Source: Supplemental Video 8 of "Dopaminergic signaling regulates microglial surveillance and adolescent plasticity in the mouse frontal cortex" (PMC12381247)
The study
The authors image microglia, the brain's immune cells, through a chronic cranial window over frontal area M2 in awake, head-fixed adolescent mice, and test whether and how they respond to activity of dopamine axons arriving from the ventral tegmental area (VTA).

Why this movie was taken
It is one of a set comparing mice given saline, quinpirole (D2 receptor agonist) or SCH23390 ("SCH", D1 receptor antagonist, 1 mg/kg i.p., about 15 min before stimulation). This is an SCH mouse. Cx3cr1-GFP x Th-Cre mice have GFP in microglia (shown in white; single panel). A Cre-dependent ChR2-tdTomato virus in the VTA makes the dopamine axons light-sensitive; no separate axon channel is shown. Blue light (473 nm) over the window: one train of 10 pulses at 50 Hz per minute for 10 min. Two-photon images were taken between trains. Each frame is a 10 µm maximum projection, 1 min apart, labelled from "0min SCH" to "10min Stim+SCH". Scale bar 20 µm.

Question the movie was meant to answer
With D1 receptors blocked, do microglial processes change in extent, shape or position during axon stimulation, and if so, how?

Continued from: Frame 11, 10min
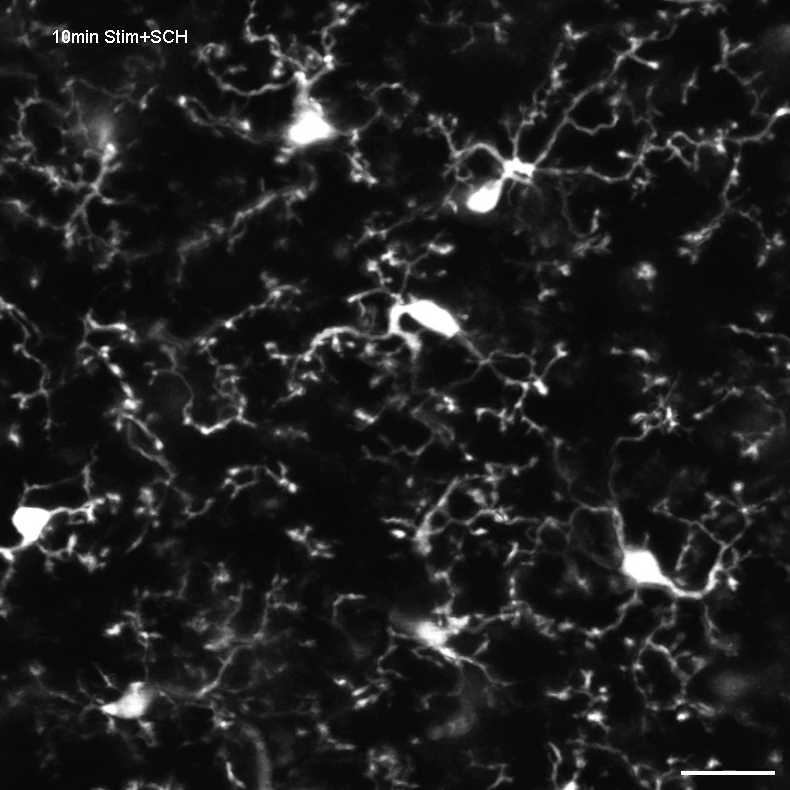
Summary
Microglia survey cortex by holding their soma in place while branches and actin-driven twigs extend and retract. In other work, purines (PMC6700820) and noradrenaline (PMC10925421) tune this motion. Here VTA axons were driven with D1-type receptors blocked.

At 0 min the cells were ramified, with little overlap. From 1 to 10 min the somata and most trunks stayed put, while twigs turned over in both directions. The largest event was in the upper-right cell: one long branch withdrew from about 25 to 3 µm, mostly between 3 and 10 min at roughly 3 µm per minute, its contents gathering in a club that moved toward the base. A side branch next to it grew by about 6 µm in the first five minutes. A process entering from the right edge advanced about 8 µm by 6 min. The central cell's lower-right tips splayed at 3 min, gathered at 5 min, reopened at 6 min and sent out a finger that gained about 6 µm between 5 and 8 min and held it to 10 min. Such opposite moves suggest local control of each branch.

The trunk seen at 9 min had also brightened at 2, 5 and 6 min, so it was probably moving in and out of the slab. No cell became amoeboid, and no processes converged on a target.

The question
The movie answers partly. With D1 receptors blocked, microglial processes changed shape, position and, branch by branch, extent, but in no common direction. Each minute the visible arbor gained and lost a similar share, about 24 to 29%, and traced process length stayed within about 5% of its start.

That balance cannot prove that retraction was blocked. The brightness distribution is almost identical in every frame here, which suggests it was equalised and would hide a net change in area. The same measures on the saline movie also stayed within about 6%, so they do not separate the two. D1 blockade clearly did not stop single branches from withdrawing. With one frame before stimulation, no unstimulated period in this mouse and unseen axons, the movie cannot show that stimulation worked or that SCH23390 blocked a response; that needs unequalised stacks from several mice.

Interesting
1. The upper-right cell loses one branch while its neighbour grows. The two may share a limited pool of membrane and cytoskeleton. Confidence: high for both length changes in the slab, low for the link. Test: label microtubules and actin, image thicker stacks, and sever one branch.

2. Fine processes trace a rounded outline about 12 µm across beside the upper-right soma throughout. Another, about 9 µm wide, lies further right and loses one side by 10 min. Others lie below the lower-middle soma and beside the lower-right cell. They may wrap neuronal cell bodies, as at the somatic purinergic contacts known from other work (PMC12782555). Confidence: low to moderate. Test: label neurons and add P2Y12 block.

3. In the lower left-centre, a compact bright tip at 3 min is elongated at 4 min and still branched at 10 min. A bulbous tip may store membrane and actin that later splits into filopodia; the solid bulb beside the upper soma, which opens into a T-shaped twig by 2 min, behaves alike. Confidence: moderate for shape, low for mechanism. Test: image an actin reporter every few seconds.

4. A smooth, broad band near the bottom edge keeps its place while nearby twigs change. It may be a perivascular macrophage, some of which are Cx3cr1-positive (PMC9712536), or a process along a vessel. Confidence: low. Test: label vessels and stain for CD206 and P2Y12.

